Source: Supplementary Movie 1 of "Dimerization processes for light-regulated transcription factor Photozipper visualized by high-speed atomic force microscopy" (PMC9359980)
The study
The authors use high-speed atomic force microscopy (HS-AFM) to image single molecules of Photozipper (PZ), a shortened and modified form of Aureochrome-1 from the alga Vaucheria frigida. PZ has a blue-light-sensing LOV domain and a DNA-binding bZIP domain joined by a linker. They compare the molecules in darkness and under blue light.

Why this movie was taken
It is the dark condition in the basic description of the molecules. Purified recombinant wild-type PZ (25 nM in the matching figure) lies on mica in buffer, with no cells and no DNA present. There is no fluorescent marker: the AFM tip scans the surface, and colour shows height, brighter being higher (height scale 2.5 nm in the matching figure). Single panel, 100 × 100 nm, 200 × 200 pixels (0.5 nm per pixel), 1.0 s per frame, 18 frames, played at 2× speed. No clock or scale bar is visible in the frames supplied.

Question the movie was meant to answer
What do PZ molecules look like on the surface in darkness, in size and shape, and how, if at all, do they behave over time?

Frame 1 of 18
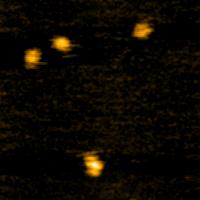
Photozipper (PZ) is a light-switched transcription factor, and here single protein molecules rest on mica in the dark, with neither DNA nor cells present. In PZ, a flavin-binding LOV domain senses blue light and a linker joins it to the basic leucine zipper (bZIP), whose basic region contacts DNA and whose zipper pairs with a partner. Earlier solution work found PZ mainly monomeric in darkness. Blue light forms a flavin–cysteine adduct in LOV, which favours dimerization and raises affinity for target DNA. This dark recording sets the baseline: how large the molecules are, what shape they take, and whether they move or change.

Four well-separated particles are adsorbed. Three are compact and rounded, about 8–10 nm across including tip broadening, as expected if the folded LOV domain dominates the topography; they are probably monomers. The fourth is taller and elongated, roughly 10 by 13 nm, with stacked, offset bands. It could be a dimer, two neighbouring molecules, or one molecule shifting as successive lines were scanned. Faint streaks beside several particles may come from a mobile segment, perhaps bZIP or linker, though tip dragging could produce them too. One frame cannot settle oligomeric state or dynamics.

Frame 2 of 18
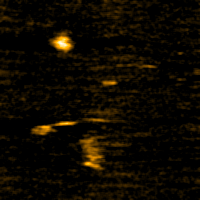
Most PZ molecules are now sliding or hopping over the mica, so binding to the surface is weak and differs between molecules. One molecule keeps its place to within about 1 nm and is only about 1 nm broader. Its brighter look does not show that it rose or gained a partner, because each frame is scaled to its own tallest point, which is now this molecule. Its neighbour and the far-side molecule have left their sites. New thin streaks, each only a few scan lines (roughly 10–20 ms) thick, lie tens of nanometres away, with a ragged patch at the end of one trail. These are probably PZ molecules crossing under the tip, whether the displaced ones or new arrivals from solution.

The elongated molecule has become a lower, jagged column about 16 nm long, which favours lateral movement during scanning over a fixed dimer shape, without excluding a dimer. Diffusion on charged mica, possibly through the basic region, would explain this, though tip pushing could contribute. None of it demonstrates dimerization or unfolding.

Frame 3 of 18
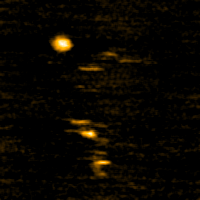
PZ is showing two surface states at once, one firmly held and one loosely held, which probably reflects how each molecule contacts the mica. The anchored molecule has kept its position for a third frame, to within about 1 nm, and now has a smooth, rounded outline about 11 by 9 nm at its base. A held molecule is crossed at the same place by successive scan lines, so its shape comes out compact. No change in its height is resolved, and whether it is a monomer or a dimer stays open.

The jagged column has broken into separate pieces spread over nearly 30 nm. They include a tall patch only about 4 nm deep, or roughly 40 ms of scanning, and a brief bright line with a low, ragged tail. The patch at the end of the frame 2 trail is gone, and the thin streaks nearer the anchored molecule lie in new places. One wandering PZ can be crossed several times within a scan, so the pieces cannot be counted as molecules or read as domains coming apart. Diffusion with brief pauses is the likeliest cause; tip pushing may add to it.

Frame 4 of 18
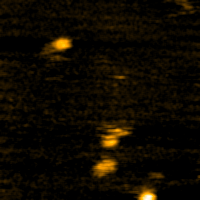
PZ is still exchanging between held and mobile states, and low material now appears beside the anchored molecule. The molecule keeps its place. It looks dimmer because the frame is scaled to a taller particle at the scan edge, so no drop in its own height is shown. A low extension reaches about 6 nm from one side, with a faint patch just beyond. The core may be the folded LOV domain, with a flexible linker or bZIP segment swinging out beside it. In other HS-AFM work disordered regions were not visible at one frame per second (PMC10077026), so a second molecule passing is at least as likely.

The scattered pieces have given way to two patches: a smaller one with a jagged leading part, and a lower, broader one about 12 by 10 nm. PZ is probably pausing longer here, although one molecule crossed twice, about 0.1 s apart, could produce both. A tall particle, cut off by the scan edge, is new and must have landed or diffused in within about a second. It stands about 1.3 times as high as the anchored molecule, but height alone does not make it a dimer.

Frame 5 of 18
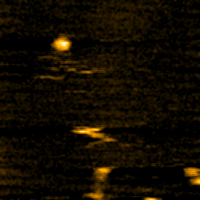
PZ's loosely held molecules are diffusing quickly again, while the anchored one shows only its compact form. It has not moved, and its low extension is gone, leaving a core about 9 by 8 nm. The extension was therefore transient: a flexible segment folding back against LOV would explain this, as would a second molecule coming and going. The core looks brighter because it is now the tallest thing in view; no recovery in height is shown. Thin streaks now lie 5–17 nm away, too scattered to be just an attached tail, so a nearby mobile PZ is likely.

The smaller of the two patches has become a zigzag about 20 nm wide, probably one molecule shifting back and forth by up to 15 nm within tens of milliseconds. The broader patch is now a column with one abrupt end that fades toward the other, as if PZ arrived, left or changed contact mid-scan. This weakens frame 4's idea of longer pauses. A two-banded particle newly appears at the side edge, while less of the tall edge particle remains in view. Neither establishes dimerization.

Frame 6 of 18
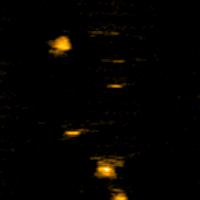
PZ's firmly held molecule shows loose material at its margin again, while another has become better held. The anchored molecule keeps its place and a core about 9 by 8 nm, but a low, ragged fringe reaches 3–4 nm beyond one side. Its dimmer peak cannot be read as a loss of height, because a taller particle now sets the frame's scale. This second low extension after frame 4 fits a flexible linker or bZIP segment moving beside LOV; a briefly touching neighbour remains possible.

Streaks now lie 20–33 nm from that molecule, too far to be its tail, which strengthens the case for freely diffusing PZ. The zigzag has given way to one brief streak, about 20 ms thick, so that molecule is still not held. Where the column stood, a tall particle about 11 nm wide adjoins low, broken lines, as if PZ settled mid-scan or had been moving just before or after it was held; a second molecule joining is not excluded. The side-edge particle has gone, and the one now at the scan edge may be a displaced molecule or a newcomer.

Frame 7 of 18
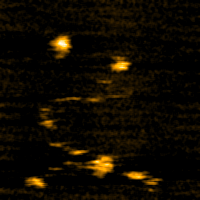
PZ's loosely held molecules are wandering more widely, while both held molecules stay near their sites but change outline. The anchored molecule stays within 1 nm; it is again the tallest in view and so sets the frame's scale, which leaves no sign of a real height change. A low lobe remains along its lower margin, consistent with a mobile linker or bZIP segment beside LOV.

The molecule that settled in frame 6 remains within about 3 nm, now with two offset peaks and thin streaks on one side. Some streaks lie over 10 nm away on the same scan lines, so a second PZ is probably passing or briefly touching it; internal movement could also split the peak, and this does not show dimerization.

Another PZ, beside one of frame 6's streaks, paused for roughly 70 ms. The scan-edge particle has gone, while two patches flanking the settled molecule share scan lines and are therefore probably separate molecules. The scattered pieces between may be one PZ's hopping path.

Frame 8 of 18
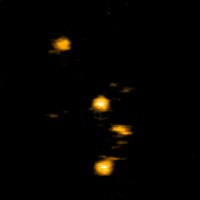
PZ molecules are again switching from wandering to holding still, and those that hold show a compact, rounded shape. The molecule that settled in frame 6 has kept its site and now has one smooth peak about 9–10 nm across, so its two peaks in frame 7 were transient. That favours a passing neighbour or internal motion over a lasting pair, though the streaks touching its margin suggest a mobile PZ or segment remains nearby.

A similar tall particle, about 9 nm wide, stands where frame 7 had only streaks; it may be the PZ that paused about 20 nm away, now gone from there, or a newcomer. A faint arc 3–4 nm beyond its margin could be linker or bZIP.

The anchored molecule stays put, with another low extension on one side, and stands at roughly three-quarters of the height of these two. This comparison within one frame shows that held PZ particles differ in height, perhaps through orientation or a partner; it does not show that the anchored one sank. The flanking patches have gone, while one jagged patch and its streaks show that at least one PZ is still hopping.

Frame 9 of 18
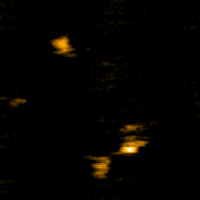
PZ's brief hold at two sites has given way: one of the tall rounded molecules has left, and the other has loosened without leaving. The central molecule is gone, so its compact hold lasted at most a second or two. The molecule that settled in frame 6 stays within about 2 nm, but is now a ragged column about 9 by 11 nm, lower than the anchored molecule where before it was taller. Fast rocking or small hops could lower its apparent height, because the tip follows moving protein poorly.

Beside it, low bands adjoin a tall patch only about 4 nm deep (roughly 40 ms of scanning) that ends abruptly, with thin streaks toward the ragged column. One PZ may have paused and hopped, in either order; a brief encounter between two is possible, so this is not proof of a dimer.

The anchored molecule again keeps its place, but its low extension now reaches mainly toward the opposite side. This fits a flexible linker or bZIP segment swinging around LOV, though a passing neighbour could mimic it. A new small patch far from the others is probably a wandering or newly landed PZ.

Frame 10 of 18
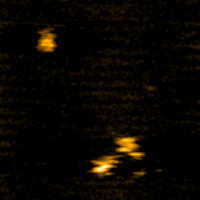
PZ's longest-held molecule has finally shifted: after nine frames at one site, it now lies about 8 nm away, roughly its own width. The molecule that settled in frame 6 moved only 1–2 nm, so stage drift cannot explain this. The contact with mica was therefore long-lived but reversible; "anchored" was too strong a word. A short slide or hop is likeliest, though tip pushing, or departure and replacement by a newcomer, would look the same. Its outline is now a ragged column about 10 by 12 nm, as if it is still rocking or a flexible segment moves beside LOV.

The settled molecule looks tall again, with a slanted peak and jagged margins. The neighbour that had cut off abruptly in frame 9 persists near its site with two offset peaks, so it probably wobbles rather than leaving. Their edges nearly touch, but no stable pair is resolved. Small patches nearby suggest further hopping, and the far small patch has gone.

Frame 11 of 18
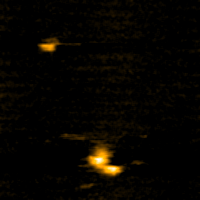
PZ's two neighbouring molecules appear to have come into contact, though the contact may not be a true dimer. The neighbour's site is empty, and two tall peaks about 8–9 nm apart now share a continuous base where the settled molecule stood. Either peak lies 4–5 nm from its old position, so which molecule is which is unclear. A 15 nm hop by the neighbour would produce this. However, the peaks occupy mostly successive scan lines, about 50 ms apart, and one ends abruptly where the other begins, so one PZ hopping sideways mid-scan fits nearly as well. A lower, ragged column beside the first peak suggests fast motion. Even genuine contact need not involve zipper pairing, since surface crowding could also bring molecules together. The group stands about 1.5 times as high as the long-held molecule, much as the settled molecule did a second earlier, so height does not settle it.

The formerly long-held molecule stays near its new site, so frame 10's shift was not momentary. Its tall part is now only about 4–5 nm deep and has an abrupt edge beside a 12 nm streak, as if PZ slid into or out of place mid-scan. Other faint streaks suggest further mobile molecules.

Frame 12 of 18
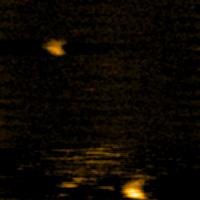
PZ's apparent contact has not held at that site: both peaks are gone, and a band of thin, low streaks up to about 35–40 nm wide crosses the area. The streaks recur over about 14 nm of scan lines (roughly 140 ms), so at least one PZ was probably shuttling faster than the tip could track.

Beyond the streaks, one tall particle about 12 by 10 nm now sits near the scan edge, 16–17 nm from the nearer old peak. Probably one PZ hopped there and became held again, while another stayed mobile; small patches about 30 nm away on overlapping scan lines support a second molecule. The particle stands nearly 1.8 times as high as the long-held molecule, so a pair moving together remains possible, as does a newcomer; two molecules are not resolved in it.

The formerly long-held PZ has moved again by about 4 nm, partway back toward the site it left, and has a notched outline about 11 by 8 nm. It is probably creeping or turning on weak contacts rather than escaping. Its dim look comes from scaling to the taller particle and does not show a loss of height.

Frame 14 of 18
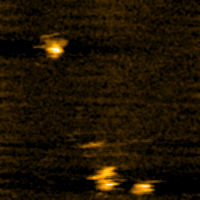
PZ's lower group now clearly includes at least two separate molecules: two tall particles share scan lines with their peaks about 18 nm apart and bare mica between them, so one hopping PZ is an unlikely source. A second earlier two compact particles already shared scan lines about 30 nm apart. This supports frame 12's suggestion of a second mobile molecule, and shows that two PZ molecules can sit close together in the dark without staying paired.

The particle near the scan edge has moved only about 5 nm, although midway a diagonal trail joined its site, as if a PZ slid about 20 nm in roughly 0.1 s, toward or away from it; return or replacement is possible. Its neighbour is a jagged, two-peaked column about 12 nm long, probably a PZ rocking or hopping. It may have come from a compact position held briefly about 16 nm away, now empty.

The formerly long-held PZ has stopped creeping, staying within about 1 nm, with no resolved change in height. Thin streaks at its margin fit a mobile linker or bZIP segment, though a passing molecule could look similar.

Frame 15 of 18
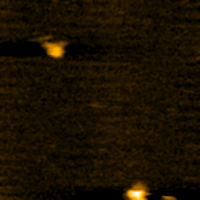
PZ's lower pair has broken up or shifted, and the mica between it and the upper molecule is now almost bare. The jagged neighbour has left its site and the streaks are gone, so its hops probably carried it toward the scan edge, out of view, or into solution. A very tall particle about 10 nm wide now sits partly cut off at the scan edge, with a low patch about 16 nm away.

Most simply, the near-edge PZ crept about 4–5 nm while the neighbour hopped past it or a newcomer arrived. Alternatively, both molecules moved about 14–17 nm the same way, so identities are uncertain. Stage drift is unlikely, because the upper molecule moved only about 1 nm. The edge particle is now about 1.3 times as high as the upper molecule, whereas a second ago the near-edge PZ was slightly lower than it. This could mean reorientation or a joining partner; it does not prove a dimer.

The formerly long-held PZ keeps its new site. It looks dimmer only because the taller particle sets the scale, so no loss of height is shown. A broad shoulder and low fringe persist on one side, which again fits a mobile linker or bZIP segment, or a passing molecule.

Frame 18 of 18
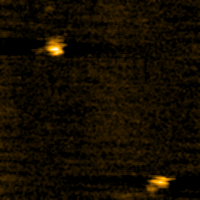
PZ ends the dark recording with one molecule held and another still able to jump. The upper molecule stayed within about 1 nm of its site, and its height shows no resolved change over these three seconds once the changing scale of the frames is allowed for. Low material beside it keeps changing place: a second earlier a small patch stood about 8 nm away with a gap between, and now there is a ragged ledge and thin streaks reaching about 10 nm from the core. That fits a linker or bZIP segment moving around a compact LOV domain, though the detached patch could equally be a passing PZ.

The near-edge molecule held its site for about two seconds, no longer standing above the upper molecule in the later part. A PZ now lies about 13 nm away, streaked and about 14 nm wide, with a low lobe, while the old site is almost bare. One hop is simplest; replacement by frame 15's neighbour is possible.

Overall, dark PZ appears compact, roughly 8–10 nm across at the base with tip broadening, and weakly held. No lasting pair was resolved, consistent with monomers but not proof.

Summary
Photozipper (PZ) joins a blue-light-sensing LOV domain to a DNA-binding bZIP domain. In earlier solution work it was monomeric in darkness (PMC8184817). Here, without light or DNA, PZ molecules bound mica weakly and switched between held and mobile states. At 0 s four separate compact particles were adsorbed; by 1 s three had left their sites or begun moving. The fourth stayed within about 1 nm until 8 s, while low material at its margin came and went. It then shifted about 8 nm at 9 s, moved about 4 nm partway back at 11 s, and held there to the end (17 s). Its changes in brightness follow the display, which is scaled to the tallest point of each frame; no change in its height was resolved. From 1 s, streaks and zigzags marked PZ probably hopping faster than the tip could follow. A second molecule settled at 5 s and held for about 4 s. Two peaks shared a base at 10 s, but the arrangement was gone a second later. Two separate molecules sat 18 nm apart at 13 s, and by 14 s that arrangement had also changed. Tip pushing may have contributed: scanning can disturb even strong molecular contacts (PMC7496922).

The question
The movie answers this partly. Held PZ looks like a compact, rounded particle about 8–10 nm across at its base and 6–8 nm at half height, including tip broadening (frames 1, 5 and 8). The folded LOV domain probably dominates this shape; bZIP is not resolved as a separate domain. Behaviour is clear in outline: molecules hold, rock, hop and disappear within seconds (frames 2–5, 9–12 and 18). Irregular or elongated outlines mostly reflect motion during scanning, so they are poor measures of size. Brightness cannot be compared between frames as height. The movie does not settle oligomeric state: no lasting pair was resolved, which fits monomers, but a compact dimer could look similar. Height and volume measurements over many molecules, and the blue-light comparison, are needed.

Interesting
1. Molecules differ in how long they hold: one stayed about 8 s, others a second or less. Orientation might matter, for instance if the positively charged basic region touches the negatively charged mica. I am confident of the difference, but not of its cause. Varying salt, using LOV-only and bZIP-only proteins, and changing tip force and scan rate would test this.

2. Low material repeatedly appeared beside the longest-held molecule and changed sides (frames 4, 8, 9 and 18). It could be a flexible linker or bZIP segment moving around LOV, but my confidence is low: a passing PZ looks similar, and in other work disordered regions were not visible at one frame per second (PMC10077026). LOV-only protein should lack it, target DNA might restrain it, and faster small-area scans could show whether it stays attached.

3. Close approaches did not last (frames 10–12 and 14–15). Dark PZ may meet without zipping together. Particles in the lower group stood about 1.3–1.8 times as high as the longest-held molecule in the same frame (frames 11, 12 and 15), so a brief pair is possible, as is a different orientation. With so few encounters, and one possibly a scanning artefact, confidence is low. Contact lifetimes could be compared in darkness, under blue light and with zipper mutants.

